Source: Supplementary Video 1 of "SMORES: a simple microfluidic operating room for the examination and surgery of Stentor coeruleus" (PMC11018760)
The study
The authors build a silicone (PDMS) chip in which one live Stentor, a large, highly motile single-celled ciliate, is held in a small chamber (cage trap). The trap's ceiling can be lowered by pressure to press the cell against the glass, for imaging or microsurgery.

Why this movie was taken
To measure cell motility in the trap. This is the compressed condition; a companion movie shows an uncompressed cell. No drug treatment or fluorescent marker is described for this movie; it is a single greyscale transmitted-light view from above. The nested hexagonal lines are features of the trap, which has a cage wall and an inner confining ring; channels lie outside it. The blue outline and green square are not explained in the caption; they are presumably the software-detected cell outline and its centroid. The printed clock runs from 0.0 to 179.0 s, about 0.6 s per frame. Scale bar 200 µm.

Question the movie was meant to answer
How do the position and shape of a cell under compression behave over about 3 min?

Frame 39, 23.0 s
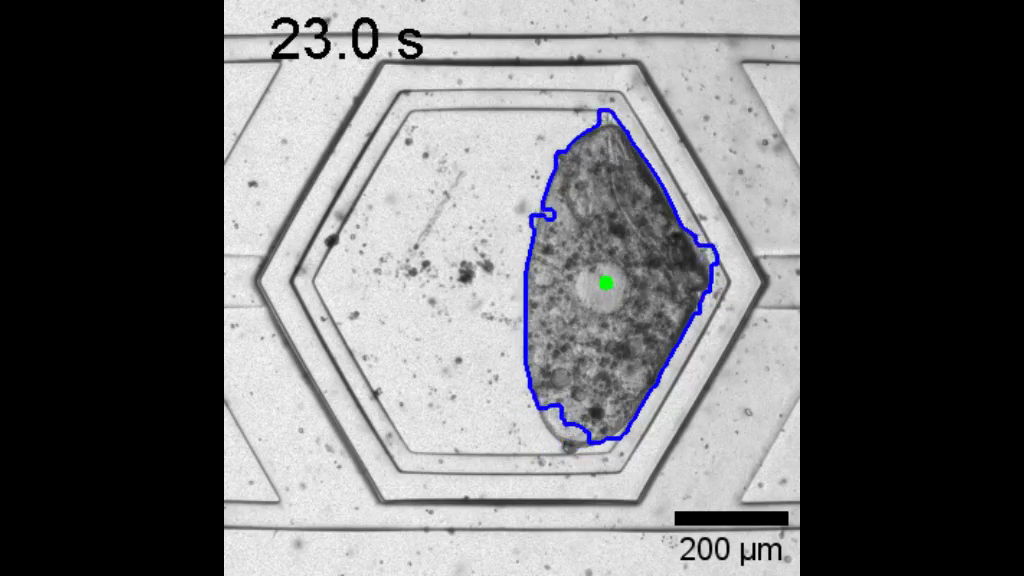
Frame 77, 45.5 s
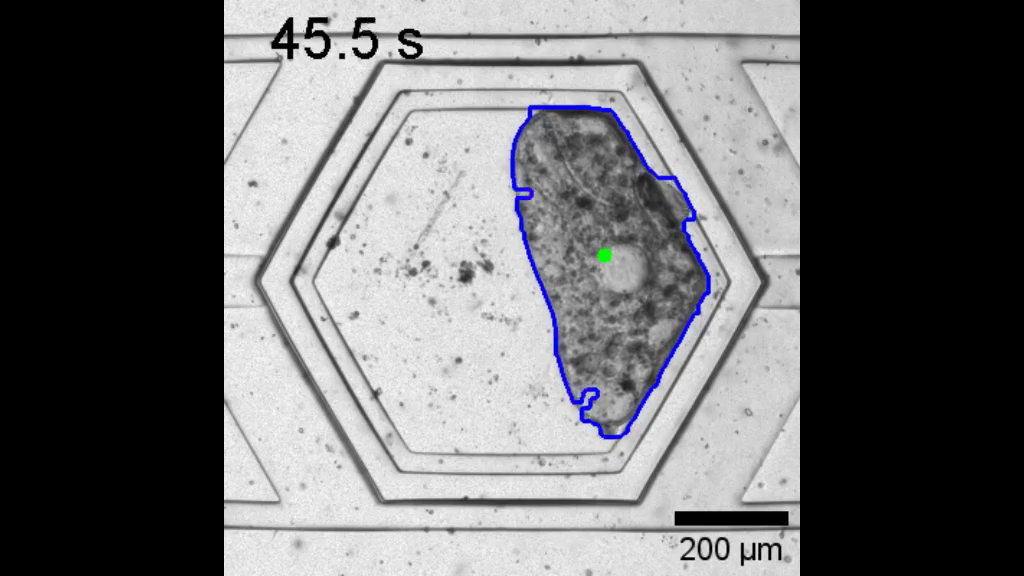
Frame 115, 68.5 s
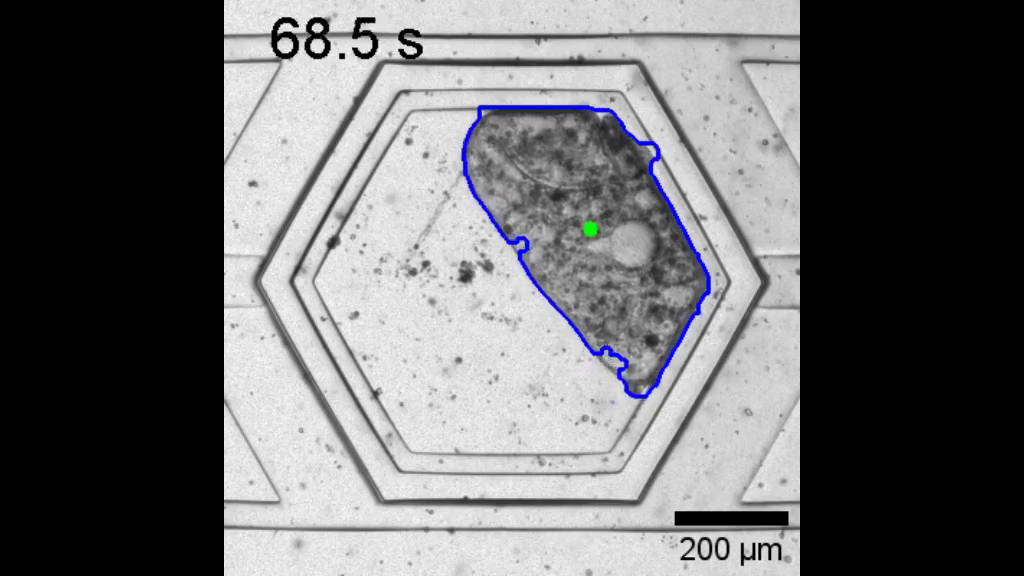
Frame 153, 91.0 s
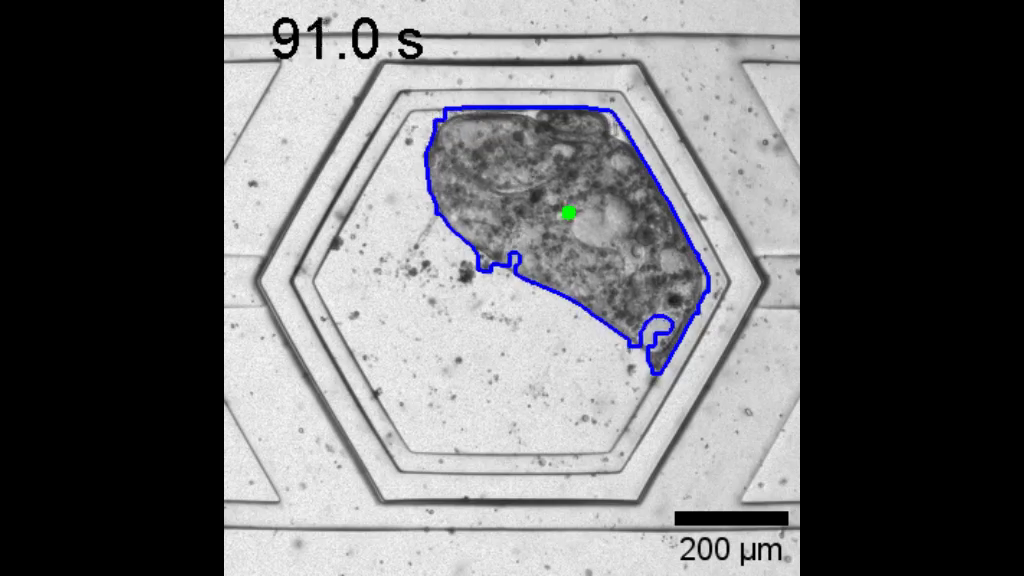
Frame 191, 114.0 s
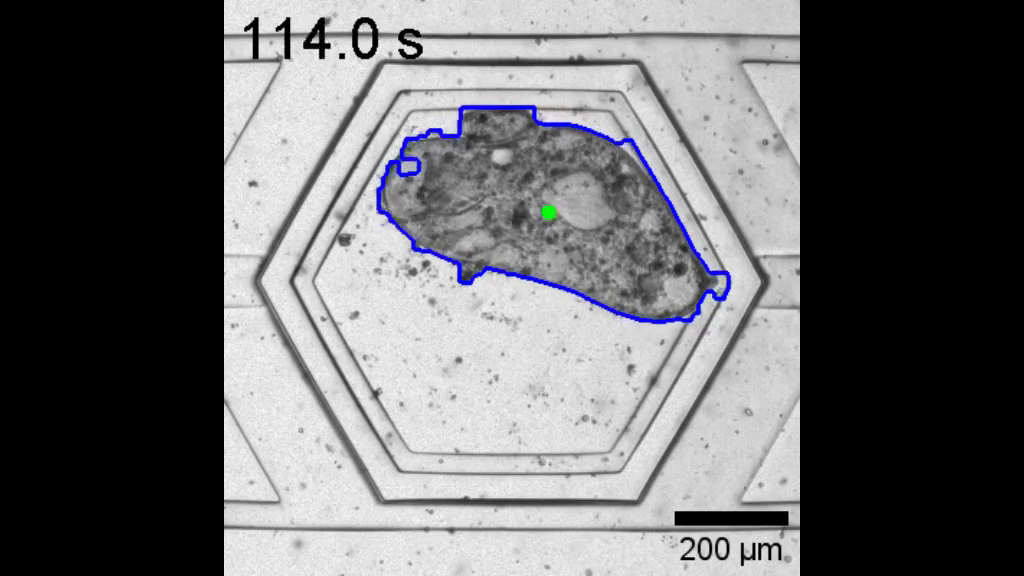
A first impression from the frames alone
A second clear compartment grows beside the large vacuole, whose original sphere then loses its outline without a visible drop in clear area. Seen: the smooth sphere gains a tapering clear extension (frames 103-128). The extension swells until there are two lobes (frame 145). The original lobe then loses its sharp edge, and one broader compartment remains (frames 153-171). Established: a contractile vacuole normally fills and empties repeatedly. Inference: a collecting canal or neighbouring vacuole may have fused with the sphere. Alternatively, the old sphere may have discharged while a replacement grew, so the total area hid the loss. No collapse is seen from frame 171 to the end, so pressing could be delaying expulsion. Two vacuoles overlapping at different depths are not excluded.

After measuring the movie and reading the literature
One clear vacuole empties as its neighbour fills
In one event in one squeezed Stentor cell, a round clear vacuole shrank over about 12 seconds while an attached clear pocket grew by a similar area, and the pair became one compartment without any visible collapse of the whole.

What cannot be tested comes first. This is one event in one cell, with no depth sections, membrane marker or external dye, so where the fluid went is not known. None of the 3 other movies can show a repeat.

The visible change is real. A round clear vacuole, steady at about 80 um across at frames 97-129, has a tapering clear pocket at its side by frame 96. From about frame 130, over roughly 12 s, the sphere shrinks to about 50 um while the pocket grows about threefold. The radius falls by a quarter before edge contrast weakens; shrinking and blurring then overlap. The dark line between the lobes weakens from frame 142 and a cleft recedes over frames 152-170. One compartment is left, which does not collapse before the end.

The claim of no visible drop in clear area holds within 5-8%: watershed gives a 5% rise at frames 130-152 and a threshold mask an 8% fall at frames 132-152. The first reader did not describe the sphere shrinking before its outline blurred.

Internal transfer and merging is favoured at about 50%: the sphere shrinks as the pocket grows and cell area shows no matching dip. Ordinary turnover, with discharge outside while a replacement fills, stands at about 35%. Several results count against transfer. The watershed shares pixels between lobes and spills beside the tracking marker. The pocket first appeared, and the pair later kept growing, without a shrinking sphere to feed them. A dark line remained while the sphere lost half its area. The bowed ceiling and drifting cell area weaken the expulsion test, and discharge towards the glass would be invisible. Overlap at different depths, about 13%, is not excluded, because local sharpness dips mildly. That the organelle is a contractile vacuole is inferred, and delayed expulsion under pressure is untested.

The paper uses the movie for velocity (Figure 3). Figure 4, the supplement text and Figure S2 do not address the event. The nearest opened paper describes Vorticella filling and a one-second discharge; Stentor papers say only that its contractile vacuole expels fluid and lies on the left. What remains is a clear but modest example of vacuole replacement or merging.

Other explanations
1. Ordinary contractile-vacuole turnover, about 35%: the old vacuole discharges outside while its replacement fills. For: the pocket exists beforehand, the sphere stays round and bounded as it shrinks, and the pair fills further afterwards without a source sphere. Against: loss and filling must match for about 12 s, and no cell-area dip is seen (weak because of the drift). Discharge facing the glass or ceiling would be invisible.
2. Two vacuoles at different depths sliding or tilting, about 13%. For: old lobe blurs, local sharpness dips, its edge contrast fades. Against: the radius falls by a quarter at unchanged edge contrast and the other lobe's far edge stays sharp. No depth data.
3. Focus, encoding or overlay artefact for the whole event, about 2%. No unusual frame jump.
The first reader's add-on that pressing delays expulsion is untested: 1 cell, no full cycle, no usable uncompressed comparison.

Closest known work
PMC13731103 (passages opened), the nearest: Vorticella contractile vacuole filling, then a 0.8-1.2 s systole into the new cytopharynx. Same: a clear vacuole shrinks as an adjoining space swells. Differs: species, leaving a cyst, about ten times faster, and the receiving space leads outside. Left as new: only this slow, confined Stentor example.
PMC8017755 (passages opened): the Stentor contractile vacuole periodically expels fluid.
PMC8511388 (passages opened): it lies left of the midline; no dynamics.
PMC8453171 (passages opened): heterotrich with one contractile vacuole; no cycle.
PMC7262877 (abstract only): Dictyostelium mutants with oversized, slow-expelling contractile vacuoles.
From memory, untested: older ciliate literature on feeding canals and merging replacement vacuoles.

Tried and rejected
Fixed thresholds for separate lobes: lost one lobe in some frames. Watershed labels of single lobes after about frame 158: they swap. Ray fit after frame 151: spread over 9 px. Long-term vacuole width (94 um at start, 80 mid-movie, larger area later) not read as filling or emptying, because the gap varies with position. Cell-area test for expulsion: no dip, but a drifting baseline makes it weak. One script failed on memory.

